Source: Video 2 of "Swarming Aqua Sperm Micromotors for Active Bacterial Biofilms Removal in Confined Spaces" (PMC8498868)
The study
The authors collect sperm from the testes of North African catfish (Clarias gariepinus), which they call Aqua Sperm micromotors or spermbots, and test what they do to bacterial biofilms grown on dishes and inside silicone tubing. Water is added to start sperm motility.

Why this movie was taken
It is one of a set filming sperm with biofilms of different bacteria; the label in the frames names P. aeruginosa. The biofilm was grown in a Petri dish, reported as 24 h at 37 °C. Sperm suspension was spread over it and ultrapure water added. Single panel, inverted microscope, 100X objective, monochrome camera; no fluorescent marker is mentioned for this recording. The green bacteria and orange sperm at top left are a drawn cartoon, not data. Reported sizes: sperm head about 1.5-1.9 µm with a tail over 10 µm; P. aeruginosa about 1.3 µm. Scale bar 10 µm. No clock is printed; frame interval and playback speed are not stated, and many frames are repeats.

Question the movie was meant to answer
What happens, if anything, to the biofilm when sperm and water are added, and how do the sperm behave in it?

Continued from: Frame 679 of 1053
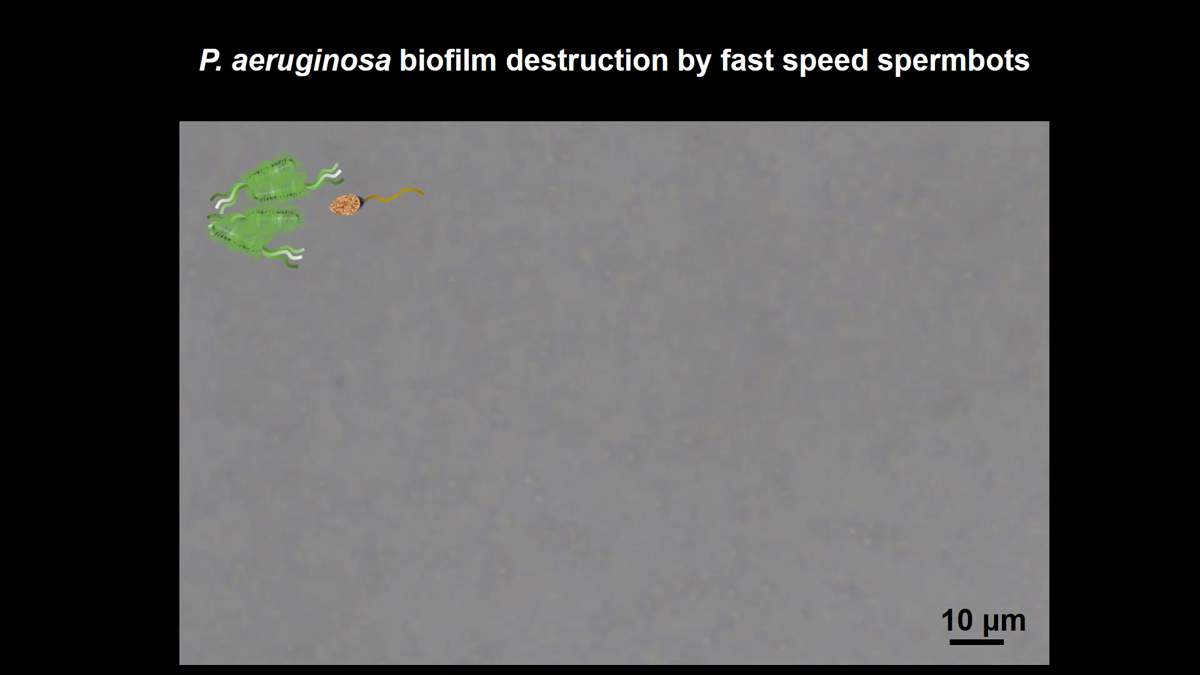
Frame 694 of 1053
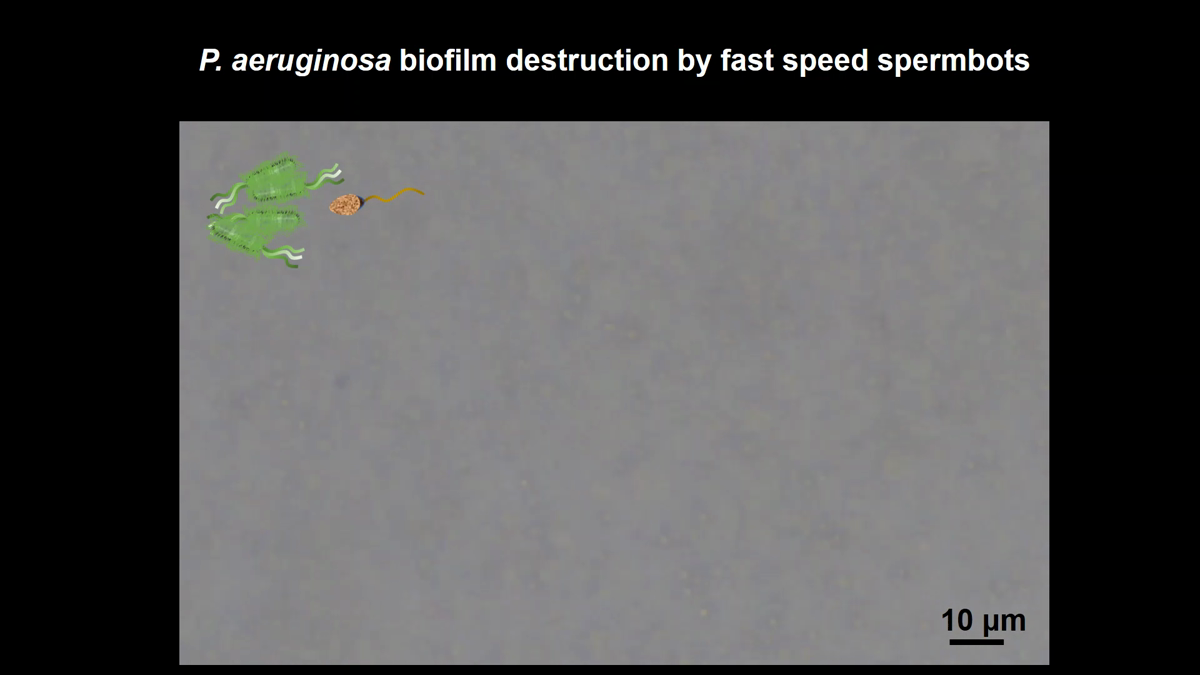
The cells give no information over most of this interval, because the image is held still: the same picture repeats from about frame 679 to 691 and changes only at the end. The apparent rest is therefore not cells coming to a halt, and the sudden new positions of the points afterwards are not a burst of movement.

Once the picture changes, the region is as before, faintly mottled with a few micrometre-scale points that could be sperm heads or bacteria near focus. How much real time the hold represents is unknown, so no speed or turnover can be taken across it. No clearing spreads, and no beating flagellum is recognisable, so there is neither further visible loss of biofilm nor evidence of sperm acting on it here.

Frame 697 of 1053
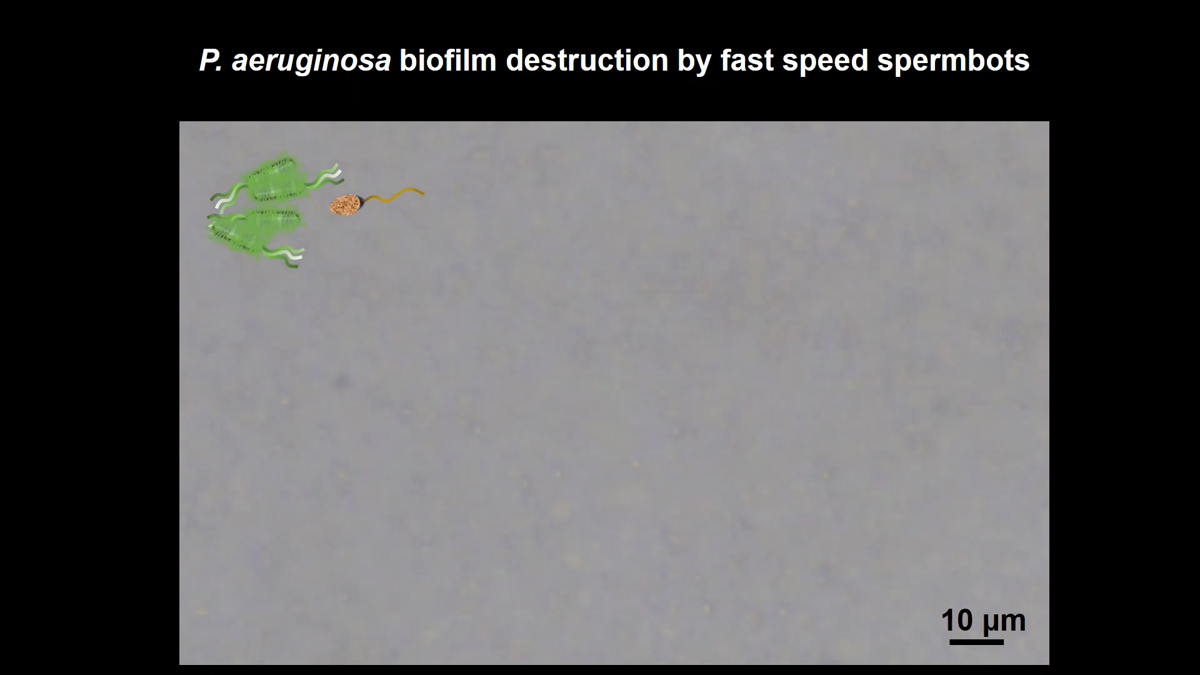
The cells show no readable change. The whole field brightens by about 13% within some four frames, and by nearly the same amount everywhere. A biofilm losing cells or matrix should let more light through patchily and progressively, spreading from where it is being broken, so this even jump is almost certainly a lamp, exposure or editing change and not clearing. It follows directly after the held image, which also points to the recording rather than the cells.

Broad shading in the mottling carries over the main brightness step, so the view probably did not jump to another part of the dish at that moment, although a gap just before it cannot be excluded. The few micrometre-scale points near focus, sperm heads or bacteria, are as sparse as before.

No beating flagellum is recognisable and no track opens in the mottling, so sperm action on the film is still undemonstrated. Brightness before and after this point should not be compared as a measure of how much biofilm remains.

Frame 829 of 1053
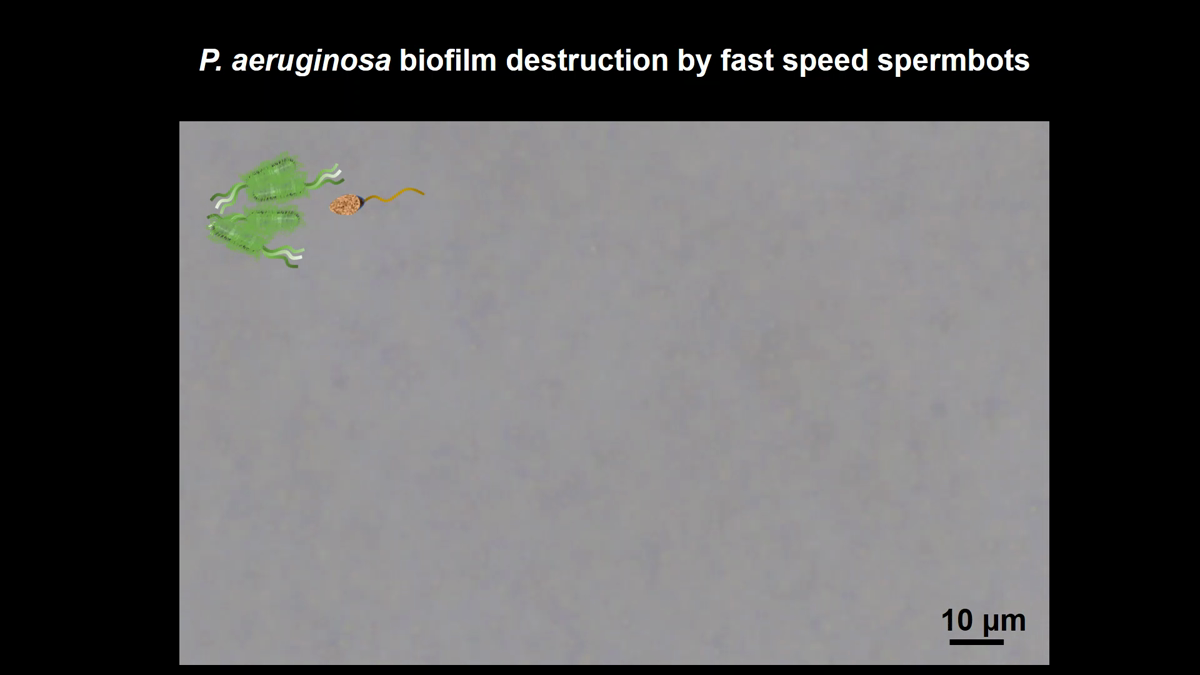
The cells all but drop out of view: the last sharp micrometre-scale points, sperm heads or bacteria, become rarer and by the end only weak, shifting mottling is left. The loss is gradual and field-wide, so cells passing out of a thin focal plane, by focus drift or by sinking, swimming or being carried away, explain it at least as well as matrix breaking down. If the film had been destroyed here, fragments, clumps or a cleared front next to surviving film would be expected, and none appears. The field dims slightly rather than clearing.

The fixed dirt spots keep their places but are fainter than they were earlier. Dirt does not disperse, so part of the lost detail must come from the recording itself, probably compression, and some cells may be hidden rather than gone.

No beating flagellum is recognisable. An empty-looking field therefore cannot count as evidence that sperm removed the biofilm, nor that intact film remains.

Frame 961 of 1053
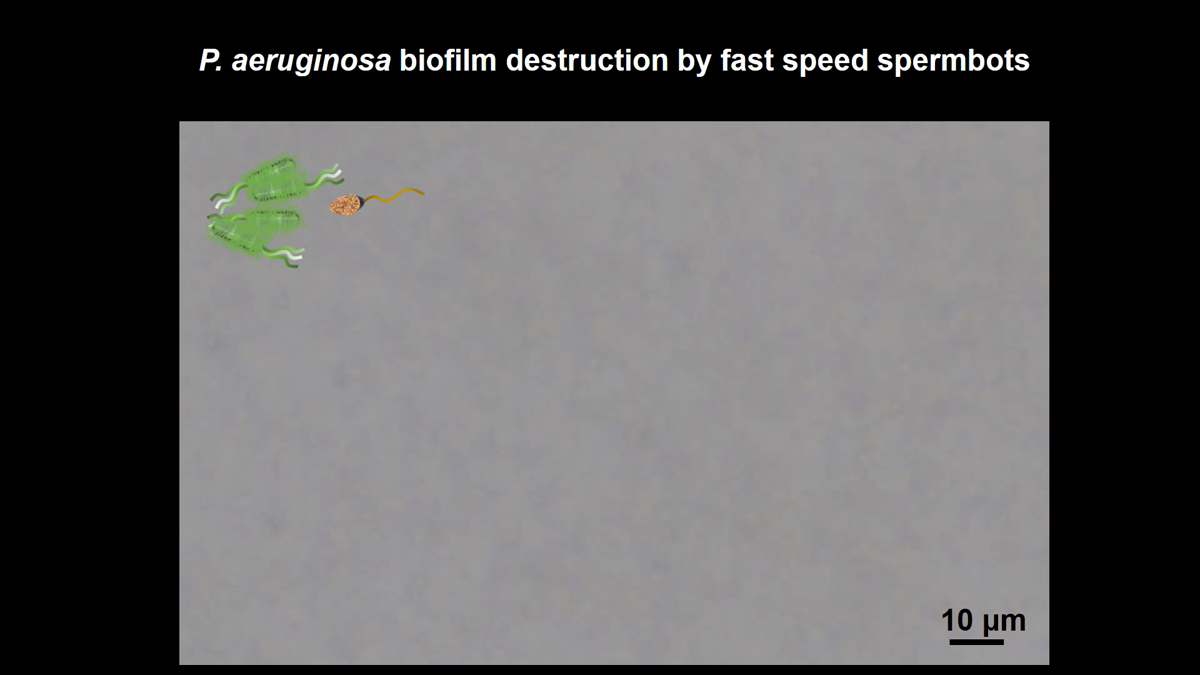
The cells show no readable change. No micrometre-scale point that could be a sperm head or a single *P. aeruginosa* can be followed, and the faint mottling that remains shifts without direction, so it is probably mostly noise and compression rather than moving cells. The focal plane may lie in fluid, in bare or emptied dish, or simply away from the surviving film, and a featureless field cannot tell these apart.

The faint dark spots weaken, return and weaken again at the same places, as dirt muted by compression would, so individual cells of similar contrast could be muted too.

No beating flagellum, drifting clump or film edge is recognisable. The title's "destruction" therefore gets no direct support from this stretch: the cells had already faded from view, and nothing shows what removed them or whether they were removed.

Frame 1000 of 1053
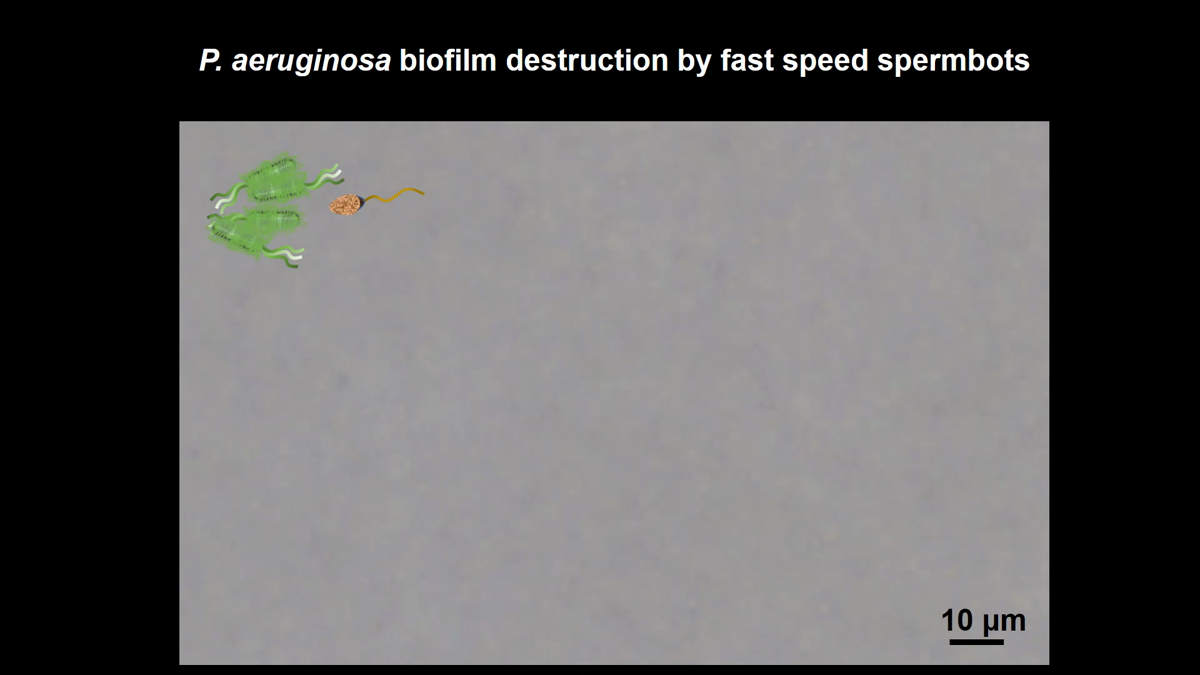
The cells show no readable change. The field stays almost featureless, and its weak mottling shifts no more than it already flickers from moment to moment, so no point can be followed as a sperm head or a single *P. aeruginosa*.

Near the end the light starts to rise evenly, by under 2%. Film coming off the dish should brighten the field patchily, beside film that remains, so a lamp or exposure change is the likelier cause, and the slightly finer texture that comes with it is too faint to count as cells returning to focus.

No clump drifts through, no film edge enters and no patch clears, so there is no visible sign of a biofilm still being broken up here. That would suit an area already emptied of cells, but equally a focal plane lying away from surviving film. Sperm swimming fast through this plane might be blurred out or lost to compression, so their absence from view does not show that beating has stopped.

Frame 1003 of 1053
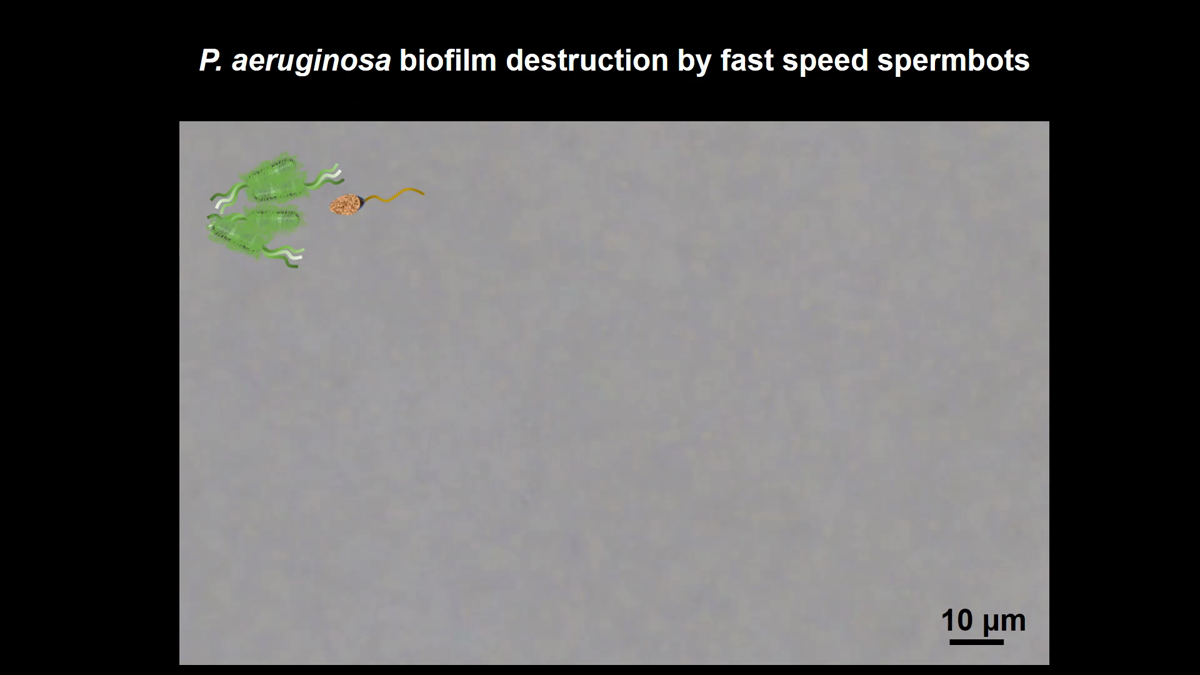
The cells show no readable change over these three frames, but the whole field continues to brighten, by about 2%, and does so evenly. Film being lifted or dissolved would be expected to clear in some places before others, so this is more likely lamp or exposure than biofilm loss.

The faint mottling takes a new pattern, yet no point can be matched across the change as a sperm head or a single *P. aeruginosa*, and nothing drifts in a shared direction as cells carried by flow would. A complete turnover this quick and this faint is more likely noise and compression than moving cells.

No flagellum, fragment or spreading clearing is recognisable. The state of the biofilm, and any part sperm played in it, is as unresolved as before.

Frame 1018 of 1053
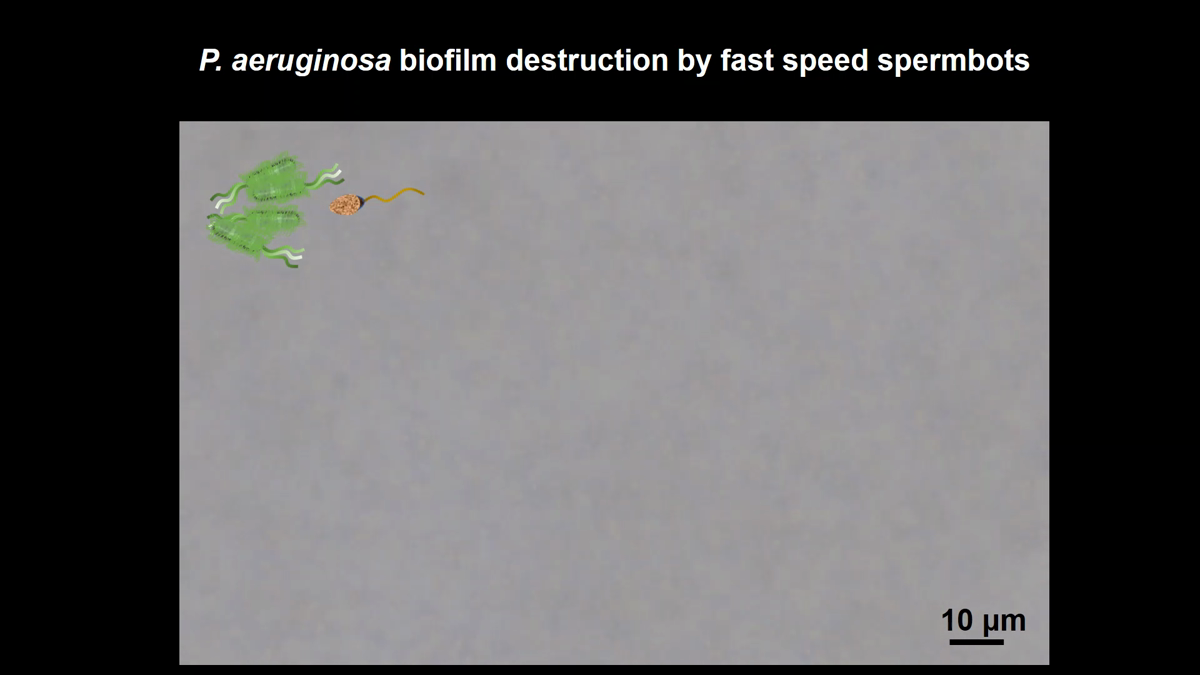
The cells show no readable change. The field brightens evenly a little further, stays level for a few frames and begins to darken again. Biofilm lost from the dish would not come back within a few frames, so this reversible change is a matter of lamp or exposure and not of clearing.

The weak mottling shifts no more than its ordinary flicker, and no point persists long enough to be a sperm head or a single *P. aeruginosa*. If the film had broken up into a dense suspension filling the fluid here, some cells should keep crossing the focal plane as brief points, as they seemed to earlier. None is recognisable, but the muted contrast of even the fixed dirt means that compression could hide them. Cells washed away, settled elsewhere, hidden by the recording or still in film outside the focal plane would all fit.

No flagellum is recognisable, so nothing connects this empty-looking field to beating sperm.

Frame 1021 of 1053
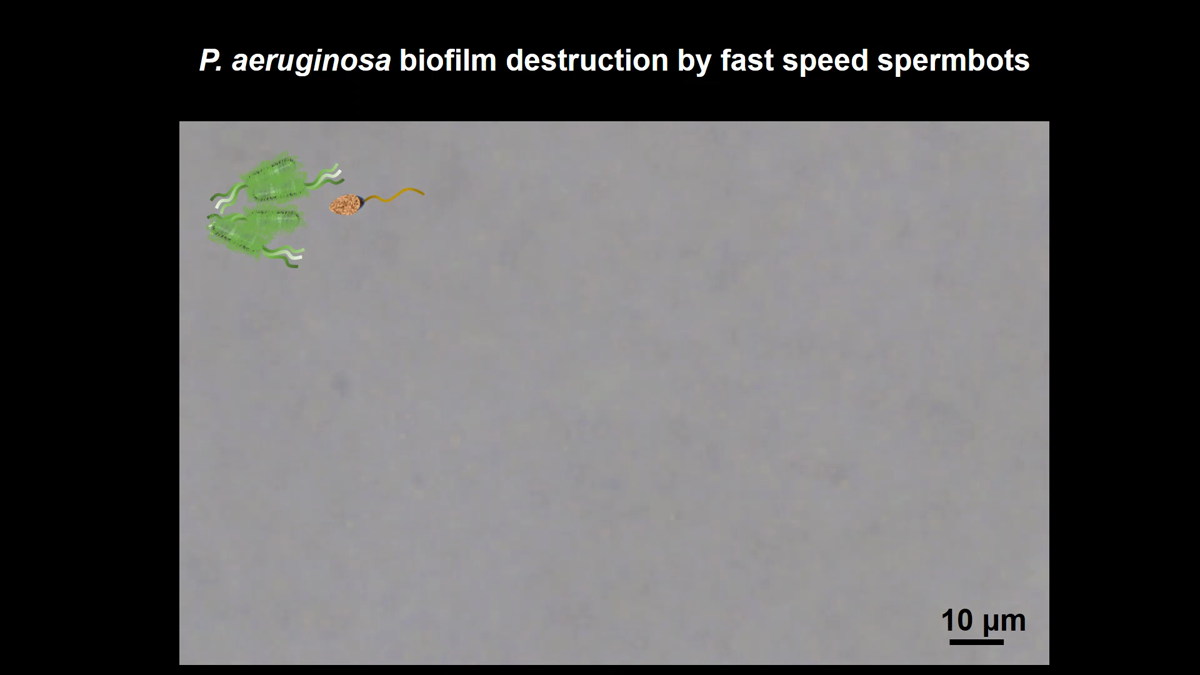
The cells show no readable change. Over these three frames the light keeps falling evenly, undoing the recent brightening, which confirms that the rise did not record biofilm leaving the dish.

The faint dark spots firm up slightly in place, and none moves or shows a flagellum. A sperm head coming into focus would probably be joined by a beating tail or would shift position, so this is dirt in the optics, rendered more clearly. A few tiny bright specks also appear, too faint and short-lived to count as sperm heads or *P. aeruginosa*.

If the recording can mute fixed spots and then restore them, it can also hide single cells crossing the focal plane. No film edge, fragment or spreading clearing appears with the small gain in detail, so neither loss of the biofilm nor a role for sperm is shown here.

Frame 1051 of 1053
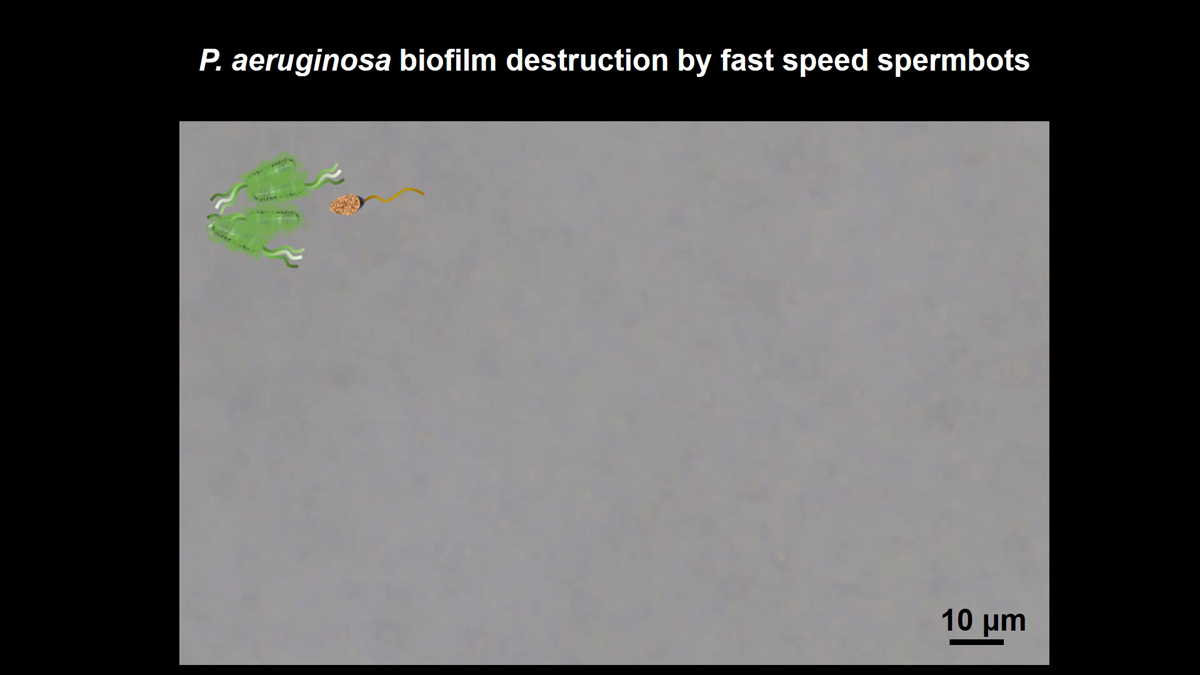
The cells show no readable change up to the end of the movie: the light settles at about its level before the brief rise, no point persists as a sperm head or a single *P. aeruginosa*, and the weak mottling only flickers around fixed dirt.

Taken as a whole, the movie shows a film that slides as one sheet, then a thinner region of slowly jostling grain, then fast points, probably sperm heads at least in part, that cross while slow grain is still in place, then a loss of that slow grain, and finally a gradual fade to a blank field. Sperm stirring and loosening the film could produce the middle of that sequence, and so could water flow, or a focal plane moving from film into fluid. The final fade is weaker evidence still, because the field did not clear as points were lost and even fixed dirt lost contrast. Beating flagella remain a plausible source of shear on the matrix, but no flagellum, torn edge or spreading clearing was recognisable, so their part has to be established from other evidence.

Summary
*P. aeruginosa* biofilm consists of rods held in a secreted viscoelastic matrix [PMC10682433]. In most freshwater fish, low osmolality activates quiescent sperm for a short burst of dynein-driven beating [PMC13565002], which could shear that matrix, although water alone could also loosen it. With no clock, times are frame numbers. By frame 61 the film is a continuous grainy sheet with a margin, and it slides as one piece. Frames 63-71 are smeared by a move, probably of the stage, to a more transparent, thinner region. There, to about frame 180, grains jostle slowly, about a quarter of a micrometre every two frames. After a loss of focus, bright points with dark surrounds appear near frames 205-227; the few that can be followed travel about 4 to 8 µm every two frames past grain that holds its place. They look like sperm heads filmed alone in water. The slow grain is lost by about frame 260. Sharp points then fade until almost none remain by 829. The image is held still at 679-691, and even brightness changes near 695 and 994-1027 are technical.

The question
The movie answers only in part. Something fast, probably sperm heads, does move over the film, at first mostly in one direction, which suggests flow as well as any swimming. Film grain that had jostled slowly is replaced by rapid turnover across the field within about 50 frames, with little loss of sharpness. That fits a film being loosened and stirred, but also a focal plane shifting into fluid, or fast cells hiding the film. No flagellum, torn edge, detached clump or spreading clearing is recognisable. The later blank field does not show removal: the light did not rise as the points faded, and even fixed dirt lost contrast, so recording quality contributes. None of the companion movies shows water without sperm, so the "destruction" in the title needs other evidence.

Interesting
First, the fast points may be sperm. In the companion *S. aureus* movie a steady film also gives way to rapid turnover with similar points, and *S. aureus* has no flagella, so bacterial swimming is not needed. Confidence is moderate, since freed bacteria carried by flow could look alike. Labelled sperm, or faster imaging that resolves the flagellum, would decide.

Second, slow grain disappears field-wide soon after the fast points are seen, without a moving front. Many sperm stirring at once, or matrix softening in ultrapure water, could loosen the film everywhere together; confidence is low, given the focus change just before. Tracking labelled bacteria at a fixed height with water, immotile sperm and motile sperm would separate these.

Third, detail fades while the field dims slightly. If the lamp was steady, dispersed cells may have stayed in the fluid and scattered light, so that the film was turned into a suspension rather than removed; confidence is very low. Confocal stacks with matrix and cell stains, plus counts of released live cells, would test this.

